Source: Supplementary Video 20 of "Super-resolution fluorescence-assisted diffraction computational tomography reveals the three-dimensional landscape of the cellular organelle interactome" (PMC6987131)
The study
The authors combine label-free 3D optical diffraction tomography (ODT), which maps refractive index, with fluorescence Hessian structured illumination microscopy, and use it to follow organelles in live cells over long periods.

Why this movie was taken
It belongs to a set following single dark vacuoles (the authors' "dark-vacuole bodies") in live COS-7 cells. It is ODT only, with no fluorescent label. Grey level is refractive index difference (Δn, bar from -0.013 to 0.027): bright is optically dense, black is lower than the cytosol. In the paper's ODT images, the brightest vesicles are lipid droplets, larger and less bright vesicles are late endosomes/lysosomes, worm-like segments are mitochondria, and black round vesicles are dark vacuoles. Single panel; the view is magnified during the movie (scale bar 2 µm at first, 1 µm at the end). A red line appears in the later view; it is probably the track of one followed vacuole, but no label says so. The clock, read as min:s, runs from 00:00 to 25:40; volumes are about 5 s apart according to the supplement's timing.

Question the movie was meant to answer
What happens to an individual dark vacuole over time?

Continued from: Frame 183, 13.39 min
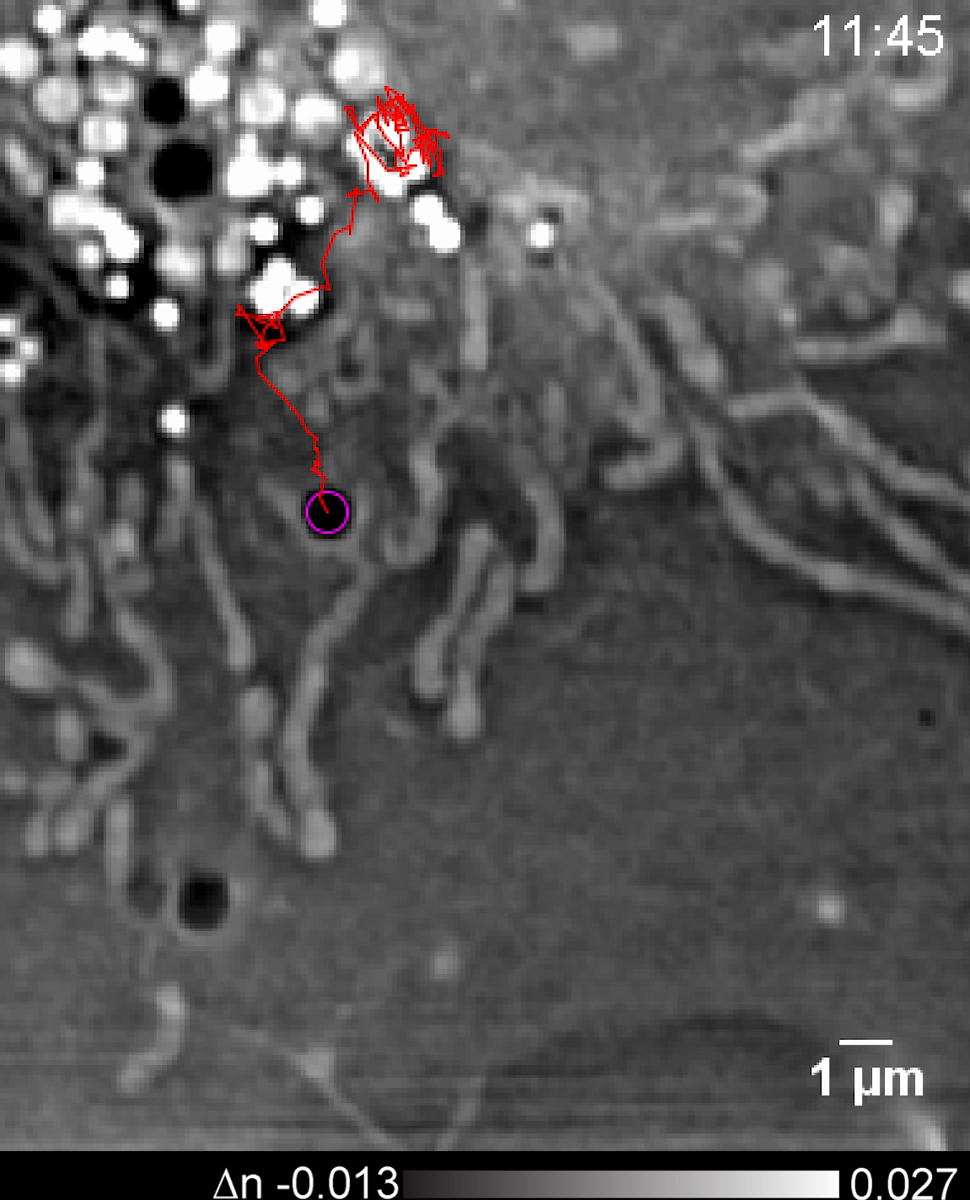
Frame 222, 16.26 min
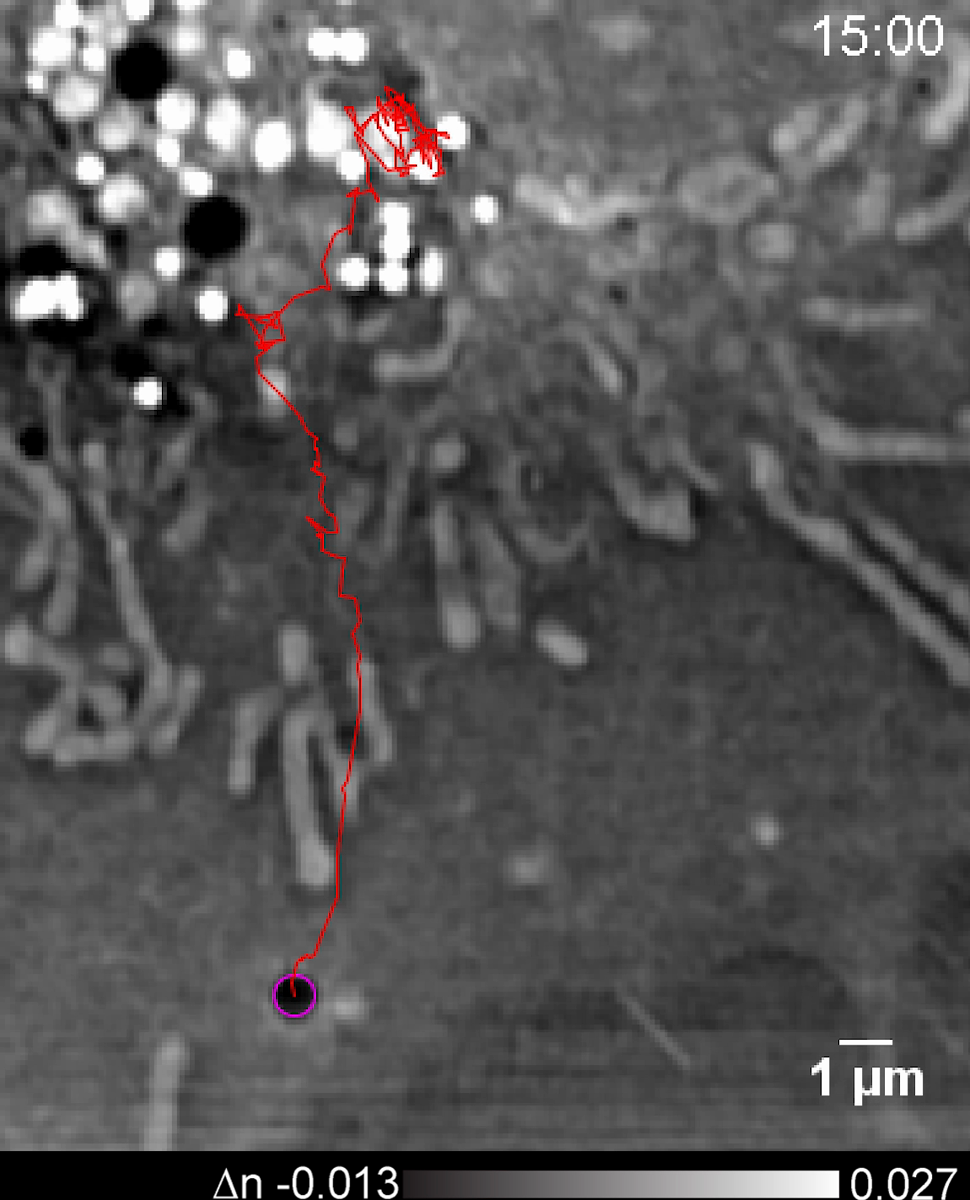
The vacuoles now travel in opposite directions at once, so outward export is not a fixed fate. The tracked one hovers near mitochondria until 12:50, runs outward past them by about 8 µm to 14:25 (near 0.12 µm/s at its fastest), then slows in the thin cytoplasm. The larger leading vacuole appears to turn back, covering about 8 µm toward the droplets between 12:15 and 13:55 on a separate path. Kinesin-like outward pulling and dynein-like inward pulling along microtubules would explain such runs, though neither motors nor tracks are visible. The inward vacuole is then lost at the cluster edge, so its fate is unknown.

That returning vacuole's core is black again by 13:25 and its outline is about 1.0 µm, so its earlier greying was mostly a shift in focus or depth rather than collapse. It stays a little smaller than before its outward trip, so modest water loss is not excluded. Its small companion drifts outward and fades out.

The tracked vacuole keeps its roughly 0.8 µm size throughout. A smaller vacuole about 1 µm from it at 12:15 stays separate, so proximity again does not bring fusion.

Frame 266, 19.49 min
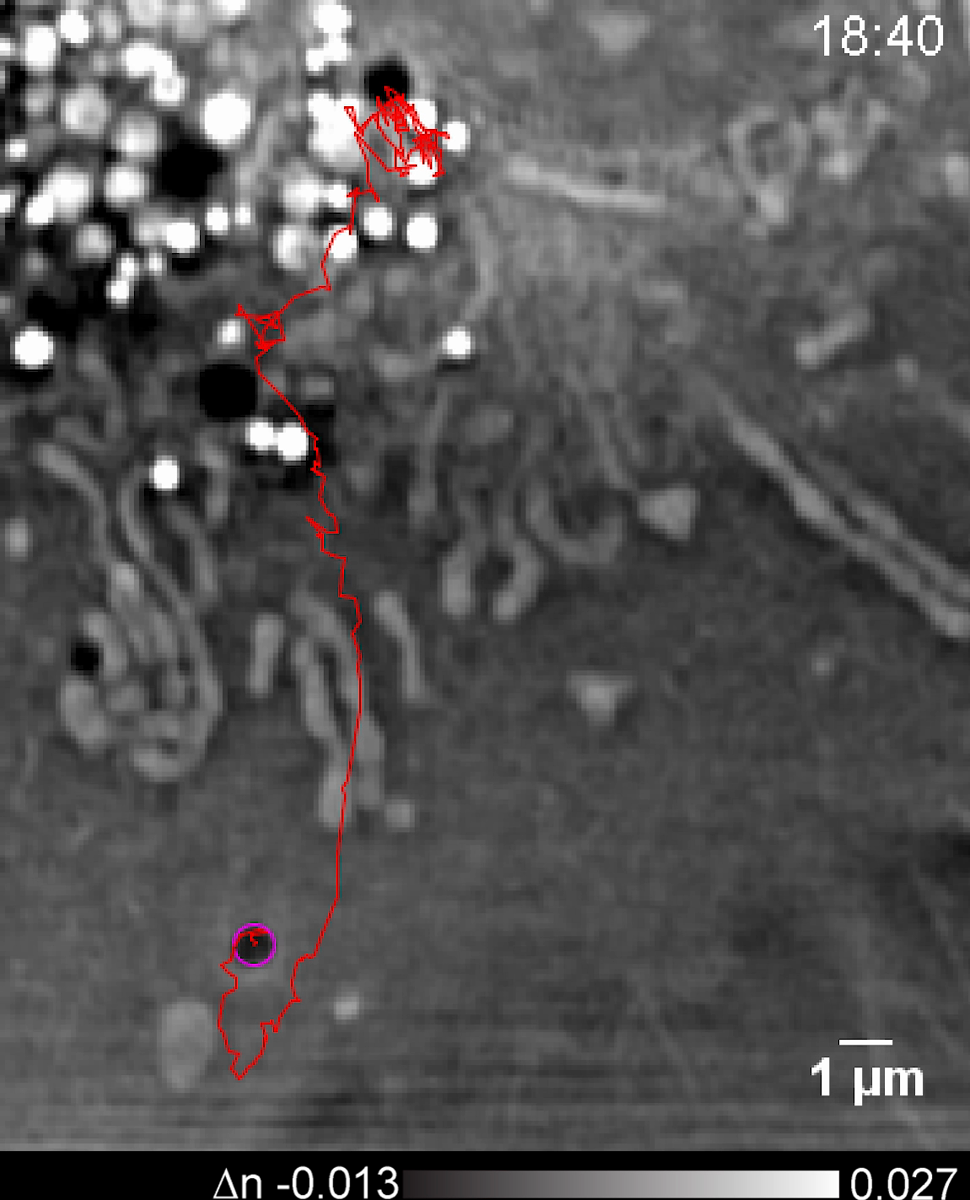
The tracked vacuole reverses on its own, so reaching the thin cytoplasm is not an endpoint. It creeps about 2 µm further out until roughly 16:45, lies beside a mitochondrion's tip until about 17:35, then has moved about 2.5 µm back by 18:05 on a separate path and lingers. A switch from kinesin-like to dynein-like pulling, or onto another microtubule, is plausible; the mitochondrion may only be a bystander. The vacuole stays round and darker than the cytosol, but it is starting to lose contrast: its core greys by almost a third by 16:00 and then holds, while its outline narrows only slightly, toward 0.7 µm. A slow loss of water or a gradual shift in depth would each do this; there is no swelling or sudden collapse.

The large vacuole among the droplets now moves about 3 µm outward in steps. It looks angular around 17:25, then round again at about the same size, consistent with brief squeezing rather than volume change. A small vacuole to one side first jitters, then runs about 3 µm into a mitochondrial bundle after 17:25.

The mitochondrion beside the turning point goes from rod to broad oval by 18:40. It may be shortening and rounding, or tilting through the optical section; its brief nearness to the vacuole does not show a causal link.

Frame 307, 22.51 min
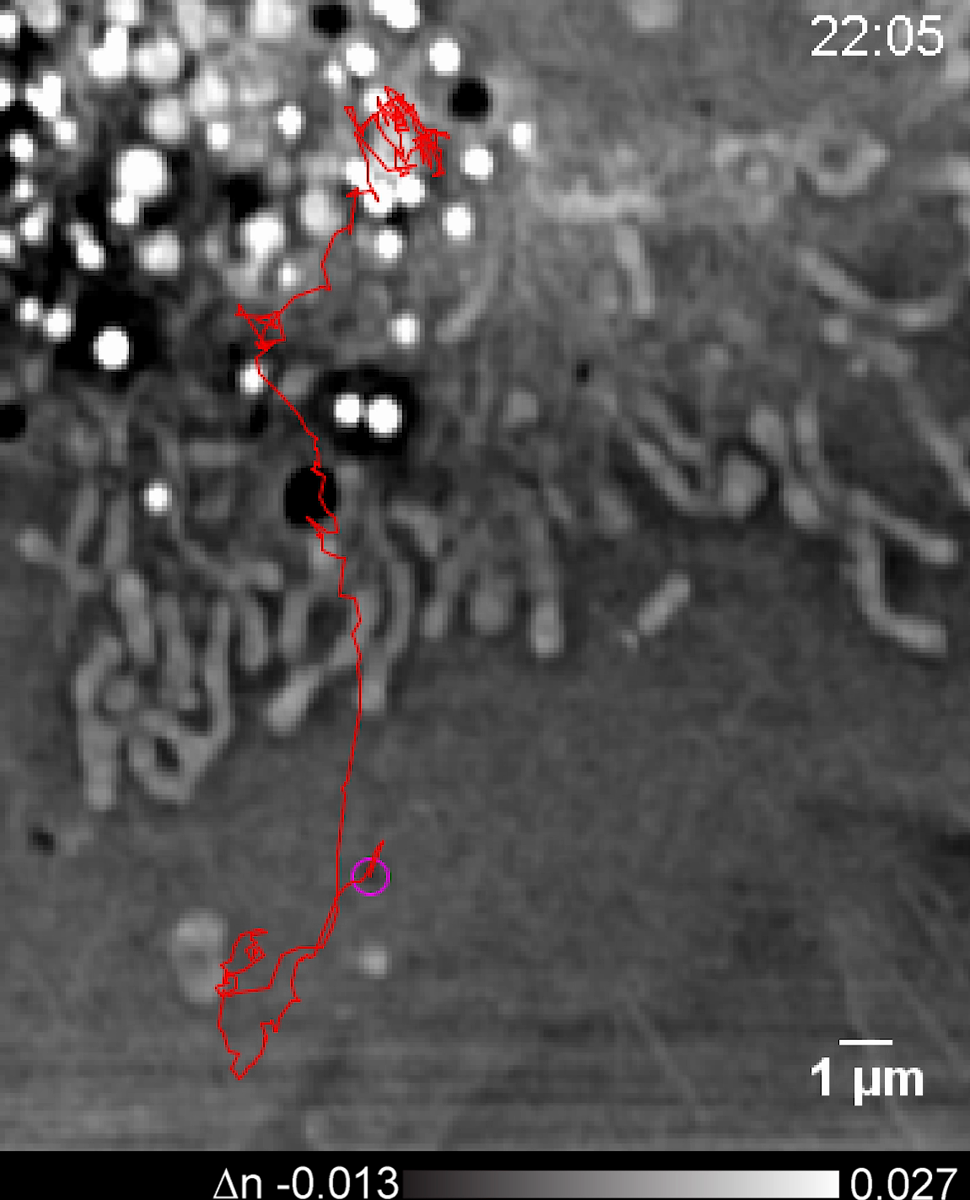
The tracked vacuole now moves back toward the nucleus while its low-index core fades away gradually. It lingers until 19:15, sits against the oval mitochondrion from about 19:40 to 20:30, then covers about 3.5 µm inward by 21:30, fastest just after leaving it, and jitters. Dynein-like pulling with a pause at contact would fit. Its contrast with the cytosol had already dropped to about half its earlier value when contact began, so contact cannot have started the loss. It flickers almost to cytosol level around 20:40 and 21:00, partly darkens again, and is down to roughly a sixth by 22:05, with the outline narrowing from about 0.7 to 0.6 µm. The flicker points to movement in depth; the steady narrowing also fits water loss. In macrophages, macropinosomes shrink to about a fifth of their volume in ten minutes as sodium and chloride leave (PMC9203271), so this pace is plausible, though nothing here identifies the vacuole as one.

The large vacuole slips about 2.5 µm outward past a droplet pair and stays black, so fading is not general. That pair looks single at 21:30 but double again by 22:05, favouring rotation over droplet fusion. The small vacuole leaves its mitochondrial bundle outward and also greys.

The oval mitochondrion already shows a paler centre at 19:30–20:20, stretches at 20:40–21:00, then looks ring-like again.

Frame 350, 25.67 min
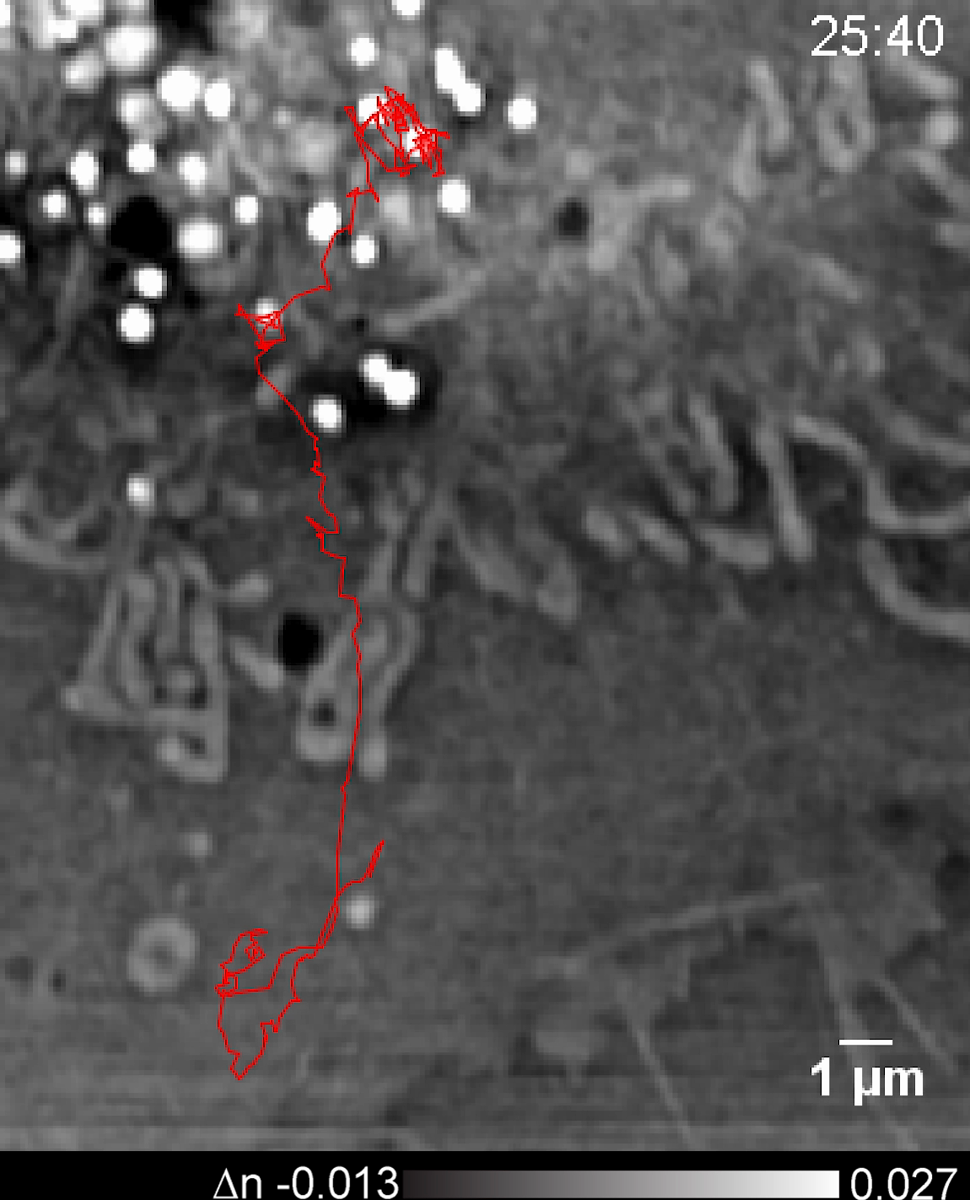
The tracked vacuole fades out rather than regaining its core. Its circle ends at 22:15, but a barely darker body remains within about half a micrometre until roughly 23:10; none is secure from 23:30 to 25:40. Such a slow loss favours shrinkage or emptying, or slow drift in depth, over a sudden burst. No partner vesicle is evident, but in cytoplasm this thin the plasma membrane lies close above and below, and fusion with it would be unseen.

Other vacuoles persist, so this is not a cell-wide loss. The large one backs up about 1 µm by 22:40, moves roughly 4 µm outward by 24:30, then stalls between mitochondria, still black. A small one runs about 8 µm outward beside the mitochondrial bundle from 22:05 to 24:30 and greys at its end by 24:55. A new large one appears among the droplets by 23:45. One at the cluster's edge leaves after 24:15, greys by 25:00, is black again at 25:20 and greys once more, so movement in depth alone can mimic fading.

The oval mitochondrion stays ring-like. In uncoupled cells such rings are often indented spheroids without a hole (PMC5762872), so a true doughnut is unproven. At the cell margin, a dense fold peaks around 24:30 and then thins, probably an actin-driven ruffle. In other cells ruffles can engulf fluid as macropinosomes, a possible vacuole source, but none is seen forming here.

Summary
The COS-7 cell packs lipid droplets, probable lysosomes and dark vacuoles beside the nucleus, with mitochondria extending into thin cytoplasm. The vacuoles' low refractive index implies a watery lumen, presumably held by a membrane in near water balance, because most keep their size for minutes. The opening view and the first 95 s of the magnified view show the same volumes with stamps differing twofold; the later clock matches the supplement, and the enlargement between them is not biology.

The tracked vacuole jittered and shifted among droplets until roughly 08:40, paused at the cluster edge until 09:55, and reached the mitochondria by 11:45. It ran about 8 µm outward between 12:50 and 14:25, turned near 16:45, and moved back in steps. Its core greyed gradually from about 14:30; tracking ended at 22:15, about 14 µm from its start, and a faint remnant was gone by 23:30. Other vacuoles also travelled both ways; one returned towards the droplets between 12:15 and 13:55. Runs, pauses and reversals suggest opposing motors on microtubules, with crowding or tethering between, but none of these was visible. Mitochondria meanwhile bent, extended, separated and probably fused.

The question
The movie answers partly. It clearly shows that an individual dark vacuole can persist for over 20 minutes, alternate confinement with directed travel, and reverse in the periphery. The frames at 01:35 and 11:45 show confinement and then escape with the dark core intact; the complete track at 25:40 shows the excursion and return.

Its end is a slow fade rather than a burst. Contrast fell to about half by 19:30 and to about a sixth by 22:00, while the outline narrowed from about 0.8 to 0.6 µm. That fits shrinkage or emptying, perhaps including fusion with the nearby plasma membrane, which this view could not show. Drift in depth fits too, since one vacuole greyed at 11:45 and was black by 13:25, and another did the same between 25:00 and 25:20. No growth or fusion of the tracked vacuole was established.

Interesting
Vacuoles came close without visibly merging, notably around 08:10 and 12:15. They may lack matching fusion machinery or be held apart by intervening structures. Confidence is moderate, because small fusions would barely change diameter. A vacuole-membrane label with Rab5, Rab7 or LAMP1 and full 3D tracking would test this.

Several vacuoles used a similar corridor beside elongated mitochondria, in both directions. Shared microtubules could guide both organelles, or mitochondria could simply border the open space. Shared routing is fairly secure; its cause is a guess. Microtubule imaging, nocodazole, and separate kinesin and dynein inhibition would distinguish these.

Fading was repeatedly seen in thin cytoplasm: the isolated vacuole near 00:20, a companion near 13:00, the tracked one, and a small one by 24:55. Supplementary Video 21 shows another greying there. Arrival at the periphery may trigger fluid loss, as ion exit shrinks macropinosomes in macrophages (PMC9203271), or thin cytoplasm may simply lower contrast. The pattern is fairly secure, its cause is not; a fluid-phase dye with full 3D volumes would separate them. The tracked vacuole also touched a rounding mitochondrion around 19:40–20:30, but about half its contrast had already gone, so contact did not start the fading.

